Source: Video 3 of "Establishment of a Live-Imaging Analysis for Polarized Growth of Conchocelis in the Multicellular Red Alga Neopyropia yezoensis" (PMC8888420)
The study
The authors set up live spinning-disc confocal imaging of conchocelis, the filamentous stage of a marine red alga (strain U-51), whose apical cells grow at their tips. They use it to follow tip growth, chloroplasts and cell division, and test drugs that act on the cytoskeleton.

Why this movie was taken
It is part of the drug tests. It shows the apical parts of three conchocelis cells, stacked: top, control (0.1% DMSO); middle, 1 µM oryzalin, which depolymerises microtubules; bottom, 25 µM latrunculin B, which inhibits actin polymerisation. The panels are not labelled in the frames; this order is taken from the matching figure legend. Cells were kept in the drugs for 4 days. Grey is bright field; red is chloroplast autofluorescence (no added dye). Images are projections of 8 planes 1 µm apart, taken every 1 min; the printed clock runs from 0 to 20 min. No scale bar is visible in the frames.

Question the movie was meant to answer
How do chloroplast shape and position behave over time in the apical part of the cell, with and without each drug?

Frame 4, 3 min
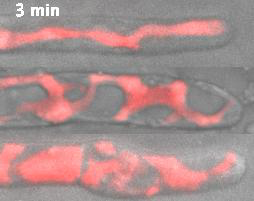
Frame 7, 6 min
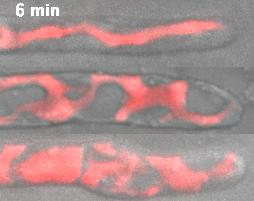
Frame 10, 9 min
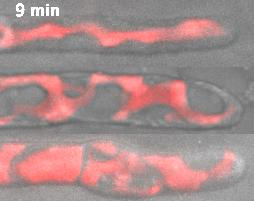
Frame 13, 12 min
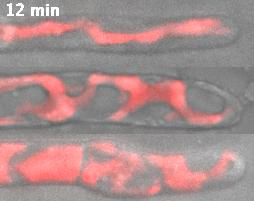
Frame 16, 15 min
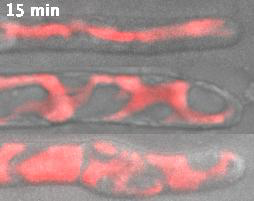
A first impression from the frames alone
The chloroplast ribbon keeps a thin, pale neck at nearly one place while the bends around it come and go. Frames: a pinched, paler stretch is present by 3 min and lies at almost the same distance from the rear of the view through 20 min, although the ribbon there rises, arches, drops and flattens and the tip advances. From about 14 min the rear segment ends beside it in an inward-pointing hook, with only faint signal linking it to the front segment. Earlier notes read the pale link as a result of the 10-12 min bend, but it precedes and outlasts that bend. Inference: the ribbon may have a lasting narrow isthmus, an attachment point, a fixed half-twist, or two overlapping chloroplasts or lobes. An early division constriction is possible but not shown.

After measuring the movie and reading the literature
A thin spot persists in a bending chloroplast
In one untreated red-alga filament tip, the ribbon-shaped chloroplast keeps a pale but unbroken stretch in nearly the same place for about 17 minutes while bends around it change; a second such stretch lasts just as long, and the paleness deepens when that stretch arches to one side, so it is probably a thin link between lobes whose look also depends on its position or depth.

Conchocelis apical cells usually hold one large lobed chloroplast reaching toward the growing tip. In the control cell of this movie it appears as a ribbon, and the first reader noticed a pale neck that stays while bends come and go.

First, what cannot be tested: thickness, depth and membrane continuity need the z-stack, which is not available, and this is one cell.

The neck is real. Its summed red signal is 0.78 of the weaker flank at frame 1, 0.52 at frame 4 and 0.37-0.60 afterwards. Its centre stays within about 11 pixels, roughly 1.5 um, while the ribbon there swings about 9 pixels across the cell and the next trough slides back and forth. It precedes and outlasts the 10-12 min arch. Colour is stored in 16-pixel blocks, which sharpens the neck's edges, but the brightness channel and the separately published Fig. 3E also show it.

Three results make it more ordinary. It is one of two dips, of eight tracked, that last the whole movie, and the other is slightly steadier. The link is unbroken in projection in all 21 frames, even beside the late hook. And the paleness is not independent of the bend: it deepens as the stretch arches toward the upper side (rank correlation 0.80, or 0.68 from frame 4), partly recovers at 17 min, and was absent at 0-1 min, when the spot was narrow but bright. Focus or illumination also changed after 14 min.

The simplest reading is a thin link between lobes that also tilts, stretches or moves deeper. A uniform ribbon leaving the imaged planes is a serious rival. A fixed anchor is not needed. Division is unlikely, since it is made here by a visible septum furrow and none is seen at the neck. Two chloroplasts occur in only 4 of 111 cells.

Elsewhere, Video 2 has one joined waist lasting 117 min, but that is 1 of 26 tracked dips; 21 lasted under 15 min. Long-lived links therefore occur but are not the rule. Still images in Fig. 1A and Supplementary Fig. 7A show thin links in other cells.

The paper shows the neck in Fig. 3E without comment, and its velocities come from protruding edges. Searches found no report of standing waists here. What is new is a short time course in one cell, expected from a lobed organelle.

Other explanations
1. Depth, tilt or twist of a uniform ribbon: about 25%. For: brightness tracks height, later width grows as it dims, late focus shift. Against: narrow yet fairly bright in frames 4-6; same site through different heights. Not testable without z.
2. Two overlapping chloroplasts or lobes: about 7%. For: hook and faint strand from frame 15; two-chloroplast cells are 4 of 111. Against: smooth single ribbon at frames 1-2; path unbroken in 21 of 21 frames.
3. Fixed attachment: about 3%. Against: it moves about 9 px across and 11 px along the cell, and the second dip is at least as steady. No attachment test exists.
4. Early division: about 2%. Against: division in Video 4 and Fig. 4B is a visible septum furrow; no wall ingrowth is seen here and the neck does not narrow steadily. Later fate not filmed.
5. Codec only: under 1%. Against: luma and Fig. 3E show it.

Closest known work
Nearest, opened: PMC8888420 (the source). Same organism, cell type and this very cell; single lobed chloroplast, waists and thin links visible in Figs 1, 3E and S7A. What is left as new is only the time course: that one or two thin places stay put for about 20 min in one cell. 
PMC12299721 (opened by keyword only): conchocelis tip growth with actin drugs; no match for chloroplast or plastid. 
PMC10726010 (opened by keyword only; otherwise abstract): land-plant plastid shape and transient ER contacts; different organism, no standing waist in the passages returned. 
PMC4853393 (opened by keyword only): chloroplast movement occurs in some red algae; nothing on waists in the passages returned. 
PMC5815851 and PMC4015805 (abstracts only): stromule anchoring, and division-ring constriction; neither tested here. 
Seven searches returned no paper on standing waists in a conchocelis chloroplast; older morphology literature was out of reach.

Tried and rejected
Whole-panel brightfield correlation and sliding the wall contour for drift: unreliable (0 to -9 px, disagreeing with frame-to-frame values near zero), so positions are in image coordinates. Ridge-crest tracking jumps between x about 55 and about 80. Sharp edges at x 64 and 96 rejected as codec blocks. Summed signal as chloroplast mass rejected: a maximum projection does not conserve it. My earlier view that a long-lived waist is typical of Video 2 was dropped after tracking every dip.

